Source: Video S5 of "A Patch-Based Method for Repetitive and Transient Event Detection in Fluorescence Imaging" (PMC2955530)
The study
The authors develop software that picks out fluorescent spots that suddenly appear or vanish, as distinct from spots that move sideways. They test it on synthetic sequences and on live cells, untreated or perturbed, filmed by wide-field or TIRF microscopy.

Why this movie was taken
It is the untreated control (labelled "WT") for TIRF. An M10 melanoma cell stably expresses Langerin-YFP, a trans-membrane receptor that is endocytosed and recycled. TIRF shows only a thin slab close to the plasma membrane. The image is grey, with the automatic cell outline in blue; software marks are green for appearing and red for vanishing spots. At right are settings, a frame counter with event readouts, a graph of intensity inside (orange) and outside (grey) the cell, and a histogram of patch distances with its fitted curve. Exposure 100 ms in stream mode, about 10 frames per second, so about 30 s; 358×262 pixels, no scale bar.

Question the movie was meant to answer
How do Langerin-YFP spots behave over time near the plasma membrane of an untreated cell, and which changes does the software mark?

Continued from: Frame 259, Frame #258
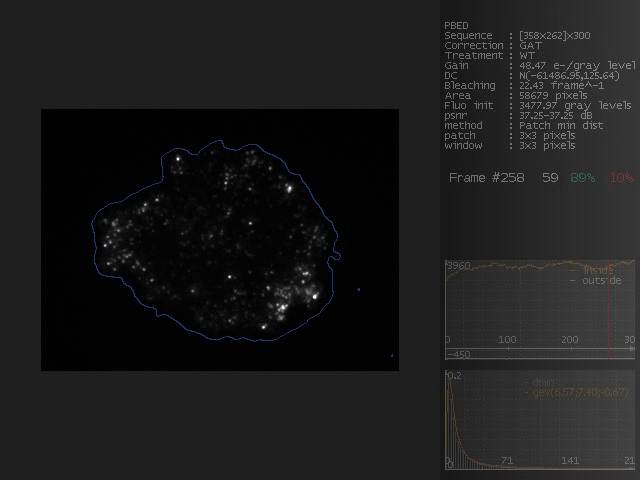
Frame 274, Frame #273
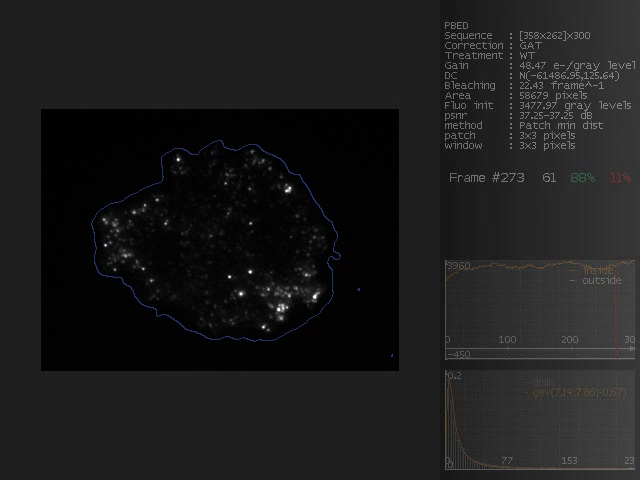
The cell appears to release Langerin in two places. On the flank between the dense group and tapered end, the spot present since 256 throws out a broad, soft haze at 260. The haze thins over the next few frames while a faint core lingers, and both are essentially gone by 267–268. Such a burst, leaving no lasting core, fits near-complete fusion with rapid receptor diffusion, although a carrier dipping into the TIRF layer could look similar. Along the interior-facing edge of the dense group, a carrier brightens to a haloed peak at 263, then dims as its surroundings fill with small points. This suggests partial spreading or endosome breakup.

Elsewhere, an interior carrier, absent at 259, is bright at 260 and stays compact through 273, favouring docking, yet it is not marked. Another appears between it and the dense group only by 273, too recently to judge. Beside the bright delivery opposite the dense group a second core appears abruptly at 268, so a second carrier probably joined it, although one endosome dividing remains possible. The lobe carrier from 228 remains docked.

The totals imply 54 arrivals and seven disappearances, one more of each. Both marks, at 265 and 267, fall on the same site beside the outpost, where a carrier flashes for about 0.2–0.3 s.

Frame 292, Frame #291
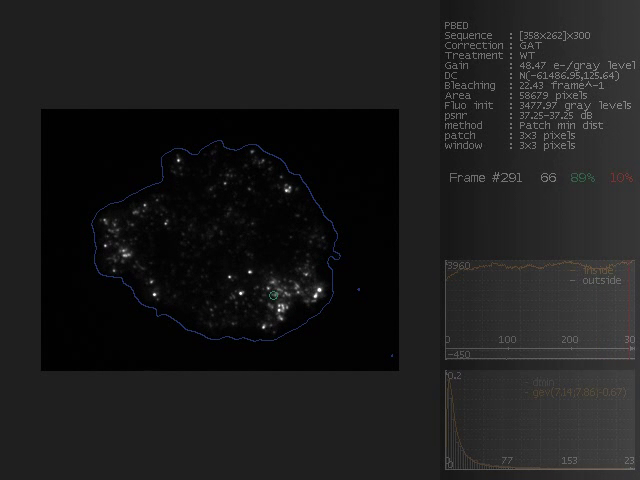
The cell probably fuses a receptor-rich carrier at its flank, between the tapered end and the dense group. Marked at frame 276 while faint, the carrier has a bright core in a broad halo by 278. The halo shrinks steadily through 285, leaving a compact core through 291. Partial release of Langerin into the membrane, followed by diffusion, would explain this, although slight withdrawal could also remove glow.

In the outpost, a carrier marked at 282 appears beside an existing core at 284 and stays compact through 291, favouring docking without detectable release. The three bright carriers between the dense group and the interior also persist, so the newcomer seen at 273 looks docked. At the dense group's inner edge, an arrival marked at 280 shows from 281 as a soft patch and never sharpens much, perhaps because its receptor spreads at once. The arrival marked nearby at 291 is too recent to judge.

The totals imply 59 arrivals, five more, and still seven disappearances. Yet the small interior carrier that arrived at frame 164, compact for over 11 s, fades between about 274 and 285 without being counted. The imbalance therefore still reflects how losses occur and are detected, while total basal signal stays nearly level.

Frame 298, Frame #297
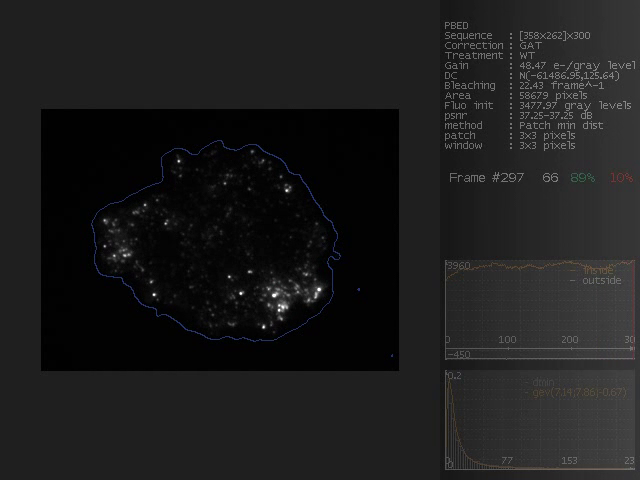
The cell delivers a receptor-rich carrier to the inner part of the dense marginal group, confirming the arrival marked at frame 291. That site was only faint haze then. By about 293 it holds a bright core, and through 297 it is among the brightest spots in the cell, with glow around it. Rise through the TIRF layer and docking within a few tenths of a second would explain this. The glow may mean some Langerin has entered the membrane, but the core has not collapsed, and neighbouring carriers or an endosome just above add haze, so fusion cannot be judged. A second burst follows at 296 in the cluster nearer the margin, where one core swells with haze; it is unmarked and too recent to interpret.

Of the three bright carriers between the group and the interior, the one farthest from the margin dims steadily, probably by withdrawing or losing receptor, while the other two hold. The totals stay at about 59 arrivals and seven disappearances, so this gradual loss is not counted. The outpost's main core and the lobe carrier persist, supporting stable docking. Near the movie's end, the untreated cell is still trafficking actively, with basal signal nearly level.

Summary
The melanoma cell cycles Langerin-YFP between endosomes and plasma membrane, and TIRF reports only the basal layer. Over about 30 s, receptor-rich carriers brightened within 0.1–0.2 s, often from sites that had looked nearly empty. Some stayed compact, suggesting docking: the lobe carrier from frame 228 (about 23 s) persisted to the end. Others gained a halo, lost core brightness and left a smaller core or scattered points, as at frames 44–69 (4.4–6.9 s), 72–84 and 171–186. Fusion with partial receptor release and lateral diffusion fits these best, although endosome breakup remains possible. A few bursts left no lasting core, at frames 32–35, 186–192 and 256–268, which suggests near-complete release.

Activity was concentrated in the dense marginal group, but also occurred at the tapered end, the lobes and the interior. Signal inside the cell rose mostly during the first four seconds, then stayed within several percent, so gains and losses, including bleaching, roughly balanced.

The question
The movie answers this partly. Untreated cells show continual, abrupt, local turnover of Langerin spots, and the software marks mainly sudden arrivals: 66 events by frame 297, about 59 arrivals and seven disappearances. Each arrival mark is drawn one or two frames before the jump it reports, which is a display offset and not early detection. Equally abrupt arrivals are missed, as at frames 131, 260 and 273. Gradual fading usually goes unmarked, as with the frame-44 carrier at 110–115. The seven losses are mixed: some follow a flare and collapse (133, 219), some are flashes of 0.1–0.3 s (220, 267), and one (189) looks like a sideways step. The marks therefore sample events and do not measure net traffic. The molecular step stays unproven: one label cannot separate fusion, withdrawal and breakup.

The paper's TIRF movie of a cell expressing the myosin Vb tail offers a comparison: six marked events in 598 frames, about a tenth of the rate here per unit area. Other work places myosin Vb in Langerin docking and fusion (PMC3618057), which fits. But that is a single, much dimmer cell, so poorer detection could contribute.

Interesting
1. The dense marginal group remains a trafficking centre throughout (frames 0–297) while its individual carriers change. A recycling compartment, microtubule ends or docking machinery may lie nearby. I am confident of the persistence, but not the cause. Co-imaging Rab11 and microtubules, then depolymerising the microtubules, would test this.

2. Many spots keep a core after their halo fades. In other TIRF recordings of M10 cells, slow release was much commoner for Langerin than for transferrin receptor (PMC5525284), so slow or partial release is plausible; membrane patches or slight withdrawal could also explain it. The tag in this cell line is described as lumenal (PMC3618057) and EYFP is pH-sensitive, so even a compact, abrupt arrival might be a fusion pore opening and not docking. I am moderately sure of the pattern. A more strongly pH-sensitive lumenal tag, brief alkalinisation of the vesicles and a second TIRF depth could separate these.

3. Basal signal rises early, by roughly a fifth, then levels off, while marked arrivals far outnumber losses throughout. The rise could be net delivery, but focus settling or light-induced YFP changes are equally plausible, so my confidence in a biological cause is low. Fixed cells under the same illumination, and a membrane marker in living cells, would test it.

